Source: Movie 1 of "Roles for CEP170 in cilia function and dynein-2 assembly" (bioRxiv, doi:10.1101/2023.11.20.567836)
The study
The authors study CEP170, a protein of the sub-distal appendages of the mother centriole, and ask whether it matters for primary cilia and for dynein-2, the motor that drives retrograde intraflagellar transport (IFT, the carrying of material along the cilium). They compare normal cells with CRISPR knockout cells in human RPE1 and mouse IMCD3 lines.

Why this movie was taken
It is the unedited control for live imaging of IFT, to be compared with CEP170 knockout clones. The cells are mouse inner medullary collecting duct (IMCD3-FlpIn) cells expressing IFT88, a component of the IFT-B complex, tagged with three copies of NeonGreen (shown in grey; brighter means more tagged IFT88). They were serum-starved for 24 h to induce cilia and filmed at 37°C by TIRF microscopy, which lights only a thin layer near the coverslip. One panel; one frame every 100 ms, 300 frames, printed clock 0.0 to 29.9 s. Scale bar 2 µm. The authors say they cannot tell ciliary tip from base in these recordings.

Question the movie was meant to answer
How does tagged IFT88 behave along the cilium of a control cell over time, in either direction?

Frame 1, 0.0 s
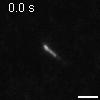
The starved kidney duct cell has built a primary cilium, a microtubule-based projection that cannot make its own proteins, so IFT trains must carry tubulin and other cargo along it. In other work, kinesin-2 pulls trains of IFT-B and IFT-A toward the tip, carrying dynein-2 as passenger; there the trains remodel, and dynein-2 brings them back toward the base. IFT88 is a core IFT-B subunit that rides both ways, so tagged IFT88 can report both motors. This control sets the normal traffic against which loss of CEP170, and any effect on dynein-2, will be judged.

At this moment IFT88 already occupies the shaft: it forms a narrow streak about 1.6 µm long, with a faint continuation that takes it to nearly 3 µm, and little signal outside. It is densest at one end, with a weaker concentration partway along, perhaps a train or several unresolved ones. The dense end could be the pool of trains assembling at the base or those turning around at the tip; the recording cannot say which. The faint stretch may hold less IFT88 or simply rise out of the thin TIRF layer. One frame shows distribution only, so movement and direction remain to be seen.

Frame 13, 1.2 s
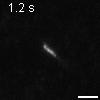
IFT88 is redistributing along a cilium that itself stays in place, and the one motion that can be followed runs toward the dense end. A concentration at the shaft's outer end at 0.3 s moves inward and is about 0.45 µm nearer the dense end by 0.8 s, roughly 0.9 µm/s, then joins the weaker mid-shaft focus. This is probably an IFT train, somewhat faster than the 0.3-0.7 µm/s reported for mammalian IFT (PMC4171540), although half a second of overlapping signal makes the speed rough.

Over the same 1.2 s the dense end loses about a fifth of its IFT88 while mid-shaft gains a similar amount and the total hardly changes. Loss from the pool to the shaft therefore fits, as trains leaving with kinesin-2 if that end is the base, or with dynein-2 if it is the tip. The pool's peak does not travel, however, so no departing train is resolved, and the inbound train accounts for part of the mid-shaft gain. By 1.2 s mid-shaft is the densest part, with two foci about 0.3 µm apart. Bleaching alone would not brighten it, though a slight tilt within the TIRF layer could contribute.

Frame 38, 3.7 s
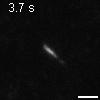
IFT trains now run inward along the faint outer stretch, showing that it is part of the route. A faint concentration near its far part at 1.9 s reaches the shaft's outer end by 2.9 s, covering about 1.0 µm at roughly 1 µm/s; this is the focus seen just beyond the dense shaft at 2.4 s. A second train appears far out at 3.3 s and lies about 0.3 µm nearer the shaft at 3.7 s, in the same direction. Steady progress while the main shaft stays in place favours a motor over diffusion, and the motor is dynein-2 if the dense end is the base, kinesin-2 if it is the tip.

Inside the main shaft, IFT88 is held instead of passing straight through: the two earlier foci merge into one about 0.4 µm from the pool by 2.2 s, which stays there and remains the densest point, with a weaker one about 0.5 µm beyond it. Trains probably slow or queue there, or arrivals balance departures, or that segment lies closest to the coverslip. The originally dense end keeps losing IFT88, about a quarter of its signal between 1.2 and 3.7 s, without refilling, and no outgoing train can be followed.

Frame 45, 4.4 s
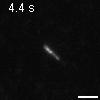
A single IFT train keeps running inward along the outer stretch toward the main shaft, the clearest directed transport so far. The focus seen beyond the shaft at 3.7 s stays distinct as it advances through successive positions, and reaches the shaft's outer end by 4.4 s. It covers roughly 0.7 µm in 0.7 s, about 1 µm/s, the same pace as the train before it. Steady progress while the cilium stays in place favours a motor over diffusion or cilium drift. The train also brightens on the way, probably by moving deeper into the TIRF layer, though added IFT88 could contribute.

It travels toward the originally dense end, so every train followed so far runs the same way. The motor is dynein-2 if that end is the base, kinesin-2 if it is the tip; speed alone cannot decide. Mid-shaft IFT88 now resolves into two foci about 0.35 µm apart, and the nearer one has begun to edge toward the dense end, probably as a train starting to move out of the crowded segment.

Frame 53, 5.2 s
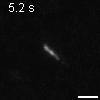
IFT trains are now delivering IFT88 back to the end that was densest at the start, so that end refills after its earlier loss. The nearer of the two mid-shaft foci moves toward it, covering about 0.2 µm in 0.8 s, and the end gains about a fifth in IFT88 by 5.2 s while mid-shaft loses some. That is slower than the inbound train, perhaps because the train slows near its terminus or merges with IFT88 already there.

The inbound train enters the main shaft and can be followed into it: its focus passes the shaft's outer end and reaches mid-shaft by 5.2 s, about 0.7 µm from the refilled pool, at roughly 0.9 µm/s. The second mid-shaft focus fades as it arrives, so the two have probably merged.

Loss followed by return suggests this end exchanges IFT88 with the shaft, as expected of either base or tip. A very faint focus in the outer stretch could be another train, but one sighting gives no direction.

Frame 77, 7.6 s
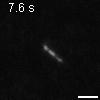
IFT traffic toward the originally dense end continues as a succession of separate trains. The mid-shaft focus moves about 0.3 µm toward that end between 5.2 and 6.0 s, then loses its identity, and by 7.2 s a compact IFT88 pool sits at the end behind a clear gap. It probably joined that pool, though the slow advance (about 0.4 µm/s) could partly reflect overlap with other trains.

The very faint outer focus proves to be another inbound train: it reaches the shaft's outer end by 6.0 s and mid-shaft by 6.6 s, running at about 0.9-1.0 µm/s, and forms the renewed mid-shaft focus there. That focus then holds its place until about 7.3 s, so the train stops or slows sharply once inside the shaft. A further train enters the outer stretch at about 7.2 s and has already moved some 0.35 µm inward by 7.6 s.

The gaps favour discrete trains over evenly spread IFT88. The end pool persists without growing steadily, so some IFT88 may be leaving, but no outgoing train is clearly resolved here.

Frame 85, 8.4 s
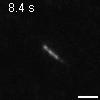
An IFT train is again carrying IFT88 toward the originally dense end. The concentration that entered the outer stretch at about 7.2 s moves inward by a further 0.4-0.5 µm in 0.8 s, roughly 0.5-0.6 µm/s, slower than the earlier trains in that stretch. It slows as it nears the main shaft, perhaps because it closes on IFT88 already in mid-shaft and the signals overlap, or because trains are held up there, as the one before it was. Its repetition of the same run strengthens the case for directed transport.

The elongated mid-shaft IFT88 now peaks about 0.25 µm nearer the dense end, and signal bridges the former gap to the end pool. That could be a train closing on the pool or one leaving it, as the pool neither clearly gains nor loses IFT88.

Behind the inbound train, a faint new focus appears from about 8.1 s and hardly moves, so its direction is unknown.

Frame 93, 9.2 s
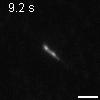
IFT trains deliver another load of IFT88 to the originally dense end, which favours closing over leaving for the signal that bridged the mid-shaft to the pool at 8.4 s. The mid-shaft concentration hardly moves until about 8.7 s, then runs into the pool as the signal between them fills in, and the end gains about a quarter in IFT88. By 9.2 s it is compact and brighter there, its peak about 0.1 µm on the shaft side of the old one, as expected if a newly arrived train has merged without quite reaching the terminus. An outgoing train starting to leave could give the same offset, and a small height change in the TIRF layer could add to the brightening.

The inbound train behind it advances about 0.4 µm in 0.8 s (roughly 0.5 µm/s) to become the new mid-shaft focus, leaving a dim tail at the shaft's outer end. The faint focus beyond does not follow: it shifts outward by about 0.25 µm between 8.4 and 9.0 s, roughly 0.4 µm/s, before it fades. That is the first sign of an outgoing train, although so faint a bead over 0.6 s is thin evidence.

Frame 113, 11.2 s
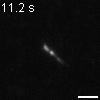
The latest inbound IFT train appears to pause in mid-shaft. It advances another 0.15-0.2 µm toward the originally dense end by 9.9 s, then holds within about 0.05 µm until 11.2 s as a compact focus about 0.8 µm from that end. The earlier, uneven slowing may have led into this stop. A motor switch, a roadblock or a crossing train could halt it, but opposing trains passing through the same spot could also look stationary.

The end pool becomes slightly dimmer and broadens toward the shaft without reaching the paused focus, consistent with a train starting to leave, though the loss is only a few per cent.

The outer tail keeps its place until about 10.5 s, then its densest part shifts outward by 0.1-0.2 µm, which could be a slow outgoing train. The sudden lengthening of the faint line after about 10.9 s is different: new IFT88 appears far out, where there had been little, too quickly to have travelled from the tail. That is more likely another train entering the stretch from the far side, although a height change in the TIRF layer could mimic either.

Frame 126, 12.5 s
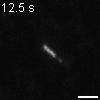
IFT trains start moving again after the pause, and two opposing movements separate in the outer stretch. The mid-shaft focus holds until about 11.6 s, then shifts roughly 0.1-0.2 µm toward the originally dense end by 11.8 s and merges with the IFT88 stretching out from it. A brief stall followed by resumption fits, but so does an inbound train passing an outgoing one.

The outer tail first condenses into a bright bead, probably as an inbound train overlaps IFT88 already there. From about 11.9 s part of it runs inward, reaching the shaft's outer part by 12.5 s after some 0.7-0.8 µm, at about 1.1 µm/s. The rest stays out as a dim focus and lies slightly farther out at the end than at 12.0 s. The split fits opposing trains that met and passed, with the outgoing one slow, but its shift is still small.

By 12.5 s a beaded band about 1.4 µm long replaces the separate pool and focus, its beads probably marking several closely spaced trains. The new arrival supplies much of the shaft's outer gain; no train leaving the dense end can be followed.

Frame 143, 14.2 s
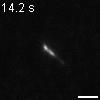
IFT trains again deliver IFT88 to the originally dense end, clearing the crowded shaft into two populations. The brightest part of the beaded band shifts toward that end, about 0.3 µm between 12.8 and 13.4 s, and slows as it joins the end pool, which gains over a quarter in IFT88 by 14.2 s. It is probably the train that had just come in from the outer stretch, so one train may have run most of the visible cilium. The end then holds a compact, bright focus, separated by a dimmer stretch from an elongated mid-shaft concentration about 0.75 µm away, probably one or more following trains. Slowing near the end fits trains docking or unloading at a terminus, though merging with the pool could exaggerate it.

The outer focus left behind at 12.5 s goes the other way. Its densest point moves steadily outward by about 0.3 µm as it fades into a thin line, at roughly 0.2 µm/s. This is the most continuous outward movement so far and probably an outgoing train, slower than any inbound train in the same stretch, though that segment tilting within the TIRF layer could contribute.

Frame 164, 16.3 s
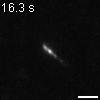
IFT trains keep feeding IFT88 inward in quick succession, but much of it now gathers in mid-shaft instead of at the originally dense end. The elongated mid-shaft concentration tightens into a focus by 14.6 s, then creeps only 0.1-0.15 µm inward, staying roughly 0.5-0.65 µm from the pool, and brightens until it is the densest point on the cilium.

Outer trains probably supply it. One runs inward from the far part of the outer stretch after 14.2 s and reaches the shaft by about 15.3 s, at roughly 0.9 µm/s. A second follows from about 15.2 s at about 1 µm/s and reaches the shaft by 16.1 s, and another bead lies behind it at 16.3 s. Arrivals about a second apart, meeting a segment where trains move slowly, would make IFT88 pile up.

Meanwhile the end pool loses about a tenth of its IFT88, so outgoing trains may add to the focus, although none can be followed across. The focus sits near the earlier pause, suggesting a recurrent stall or crossing point, or simply the stretch closest to the coverslip.

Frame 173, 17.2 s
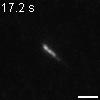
IFT trains release the mid-shaft concentration toward the originally dense end, while fresh inbound trains refill the shaft behind it. The focus stays dominant until about 16.8 s, then loses its dominance within about 0.4 s as IFT88 forms an elongated band. By 17.2 s the originally dense end has refilled to become the brightest point, and a weaker peak remains in nearly the old mid-shaft position. This inner gain fits a held train, or part of it, resuming inward travel.

The shaft's outer part gains about a quarter in IFT88, forming a broad concentration some 0.55 µm beyond the old focus. It comes from outside: a bead in the outer stretch at 16.2 s runs inward at a little over 1 µm/s and reaches the shaft's outer end by 17.0 s, and another inbound bead follows it. No outgoing train is needed to explain the gain, and none is seen.

Brightening on both flanks while the centre dims argues against bleaching alone, and the rapid dispersal favours a temporary hold-up over a fixed accumulation, though a tilt within the TIRF layer could contribute.

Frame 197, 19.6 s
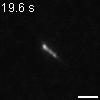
IFT trains finish another delivery to the originally dense end and leave the middle of the shaft relatively depleted. A peak that separates from the shaft's outer part at about 17.3 s moves inward through mid-shaft, some 0.3-0.4 µm by 18.0 s (roughly 0.5-0.6 µm/s), then merges with the end pool, which stretches shaftward and tightens by 19.6 s. The end gains about a quarter in IFT88 while mid-shaft loses a similar amount, as expected if the arriving train settles into the terminal pool. The pool's peak lies about 0.1 µm nearer the terminus, but the end's outline has shifted by as much, so the end itself may be moving or tilting.

Behind it, another inbound bead from the outer stretch reaches the shaft's outer end by about 17.8 s. A focus is clear there from 18.0 s, then creeps outward by about 0.2 µm to lie some 1.25 µm from the pool. At roughly 0.15 µm/s this is much slower than the inbound trains: it could be a slow outgoing train, a paused one, or opposing trains overlapping, and the inbound bead probably contributed IFT88 to it.

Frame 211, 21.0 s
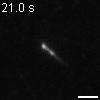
IFT traffic separates in two directions from the shaft's outer end: most IFT88 moves inward while a fainter train leaves along the outer stretch. The focus that was creeping outward at 19.6 s blends into the shaft by about 20.1 s. From 20.3 s an inner focus and a weaker outer bead flank its old site, and by 21.0 s the inner one is a distinct mid-shaft focus, about 0.3 µm closer to the originally dense end than before. That averages only about 0.2 µm/s, far slower than inbound trains in the outer stretch, as expected if trains are held up within the shaft.

The outer bead moves steadily outward, covering about 0.5 µm by 21.0 s at roughly 0.4-0.5 µm/s, and stretches as it goes. Moving opposite to the inner focus, and starting where that focus had been, it is best read as an outgoing train that had overlapped an inbound one. Whichever end is the base, one of these movements is kinesin-2's and the other dynein-2's. Tilting of that segment alone would not carry a bead this far.

The end pool stays compact. Its peak and its outline both lie about 0.1 µm farther terminus-ward, so the end itself probably shifts or tilts.

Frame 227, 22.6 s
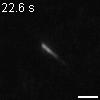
IFT88 becomes more evenly spread along the main shaft as the terminal pool weakens and the mid-shaft focus moves inward. The focus advances about 0.25 µm by 21.7 s, then blends with the stretch beside the pool, filling what had been the gap. The pool stays compact until about 21.5 s, then dims, and by 22.6 s it barely stands out from a nearly continuous band.

Loss from the pool suggests trains leaving, but the balance does not show where they went: the pool loses nearly a fifth of its IFT88 signal, mid-shaft gains only a few per cent, and the shaft's outer part also loses about a fifth. The cilium as a whole dims by about 15%, so bleaching or a shift out of the TIRF layer probably explains much of the pool's loss, while inbound supply can fill the gap.

The outgoing train in the outer stretch continues at a similar pace, roughly 0.4 µm/s, to lie about 0.4 µm farther out by 22.0 s, where it slows or becomes too faint to follow. It has now been tracked for about 2 s, the longest outward run so far.

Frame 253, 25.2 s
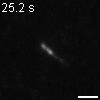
Opposing IFT trains meet and pass in the outer stretch, the clearest two-way traffic of the recording. A bead just beyond the shaft creeps outward by about 0.3 µm from 22.7 to 24.1 s, at only 0.2 µm/s. A fainter bead comes in from farther out from about 23.0 s, and by 24.2 s the two form one bright spot roughly 1.8 µm from the pool.

After the meeting two movements separate. The brighter train runs inward without a break and by 25.2 s forms the brightest focus on the cilium, about 0.85 µm from the end pool, having covered roughly 0.9 µm in 0.9-1.0 s (0.9-1.0 µm/s). The dimmer bead, which first seems to trail behind it, moves outward by about 0.3 µm between 24.6 and 25.2 s. The simplest reading is that the trains passed each other, but reversal at the meeting point would look similar without separate labels.

The shaft's outer part thins behind the inbound train, as expected if IFT88 moved inward with it. The end pool is distinct again across a dimmer gap but has not gained, so this load has yet to arrive.

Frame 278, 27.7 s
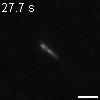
An IFT train completes the delivery that was still pending at 25.2 s, and the originally dense end regains its compact IFT88 pool. The train can be followed right to the terminus: its focus moves about 0.2 µm inward by 25.6 s, broadens as it crosses the inner shaft, and reaches the end by 26.6 s, at roughly 0.6 µm/s. It ran faster in the outer stretch, so it slowed within the main shaft. The end gains IFT88 on its arrival and is compact from 26.9 s, which directly links a single arriving train to refilling of the pool.

The dim outer bead travels the opposite way, moving outward by about 0.6 µm between 25.2 and 26.3 s (roughly 0.6 µm/s) before it becomes too faint to follow. It is a second well-resolved outgoing train, the faster of the two. The main shaft gains IFT88 at its outer side by 26.0 s from a separate weak bead that probably came inward.

By 27.7 s a weaker focus stands out about 0.85 µm from the pool, near the recurrent stall or crossing site. The outer stretch nearly empties and the whole cilium dims, so bleaching or a shift out of the TIRF layer could hide faint trains.

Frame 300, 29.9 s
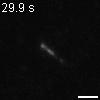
IFT traffic ends the recording with a hold-up in mid-shaft and an outgoing train in the outer stretch. The end pool and the mid-shaft focus both persist for about 2 s, the focus staying roughly 0.8-0.9 µm from the pool and elongating outward by 29.9 s. No delivery or departure shows at the pool. This further hold in the same part of the shaft strengthens a recurrent stall or crossing site, though height in the TIRF layer could favour it.

IFT88 moves outward beyond the shaft: a weak concentration at the shaft's outer end at about 28.2 s lies progressively farther out, slowly at first and then faster, and forms a separate bead about 2.35 µm from the pool at 29.9 s. It averages roughly 0.3-0.4 µm/s, in line with the earlier outgoing trains, although it is faint and a newly arriving inbound bead could contribute at the end.

Over 30 s, this control cilium carries IFT88 both ways: toward the dense end at about 0.8-1.2 µm/s in most of the outer stretch and more slowly within the shaft, and away from it at about 0.2-0.6 µm/s. Which flow is dynein-2-driven remains undecided.

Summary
The cilium cannot make protein, so IFT trains must supply it. From other work, kinesin-2 carries them to the tip and dynein-2 returns them to the base. In this cilium, tagged IFT88 moves as discrete trains in both directions along a largely stationary shaft. Trains run from the faint outer stretch toward the originally dense end throughout, most clearly at 1.9-2.9, 3.3-6.0, 5.2-6.5, 7.2-9.4, 11.9-13.4, 14.2-15.4 and 24.2-26.6 s. They move at about 0.8-1.2 µm/s in the outer stretch, one of them slower, and at 0.2-0.9 µm/s within the main shaft. Fainter trains move outward at about 0.2-0.6 µm/s, best seen at 12.2-14.0, 19.6-22.0 and 22.7-26.3 s, probably also at 8.4-9.0 and 28.2-29.9 s. Opposing trains meet near 24.2 s and appear to pass. The end pool falls by nearly half in the first 4.4 s and refills near 5.2, 9.2, 14.2, 19.6 and 26.5 s; the last refill follows one train tracked to the terminus. IFT88 is held in mid-shaft around 2.2-3.7, 6.6-7.3, 9.9-11.6, 14.6-16.8 and 27.9-29.9 s. Total signal rises by about a fifth to 17.6 s, then falls by about 40%, so height within the TIRF layer contributes as well as bleaching.

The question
The movie answers this largely. In this control cilium IFT88 moves processively both toward and away from the dense end. Inbound trains are frequent and fast; outgoing trains are fewer, fainter and slower, and can be followed only in the outer stretch, since none is resolved leaving the pool. Their lower count may reflect poor visibility over the crowded shaft. With tip and base unknown, neither direction can be assigned to dynein-2. One control cilium also says nothing about the effect of CEP170 loss.

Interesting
1. Inbound trains in the outer stretch are about twice as fast as outgoing ones. In other IMCD3 cells, five IFT-associated proteins moved at about 0.4-0.45 µm/s both ways (PMC4171540). The difference may reflect the two motors, but comes from a few tracks in one cilium. Kymographs of many cilia with a base marker would test it and show which motor is faster.

2. Inbound trains slow or stop about 0.4-0.85 µm from the end pool, at least five times. Trains may stall, queue or cross opposing trains there. Recurrence is fairly secure, the cause is not, and closeness to the coverslip could favour this segment. Two-colour imaging with an axoneme or membrane marker would help.

3. The end pool empties and refills every 4-7 s or so. In other IMCD3 cells the basal IFT88 pool recovers from the cell body within about 17 s after bleaching (PMC5451262), so bleaching this pool alone, with a base or tip marker, could show which end it is. From about 18 to 27 s the pool and the outline of the end also shift about 0.3 µm terminus-ward together, so the end probably bends, tilts or drifts; growth seems too slow.

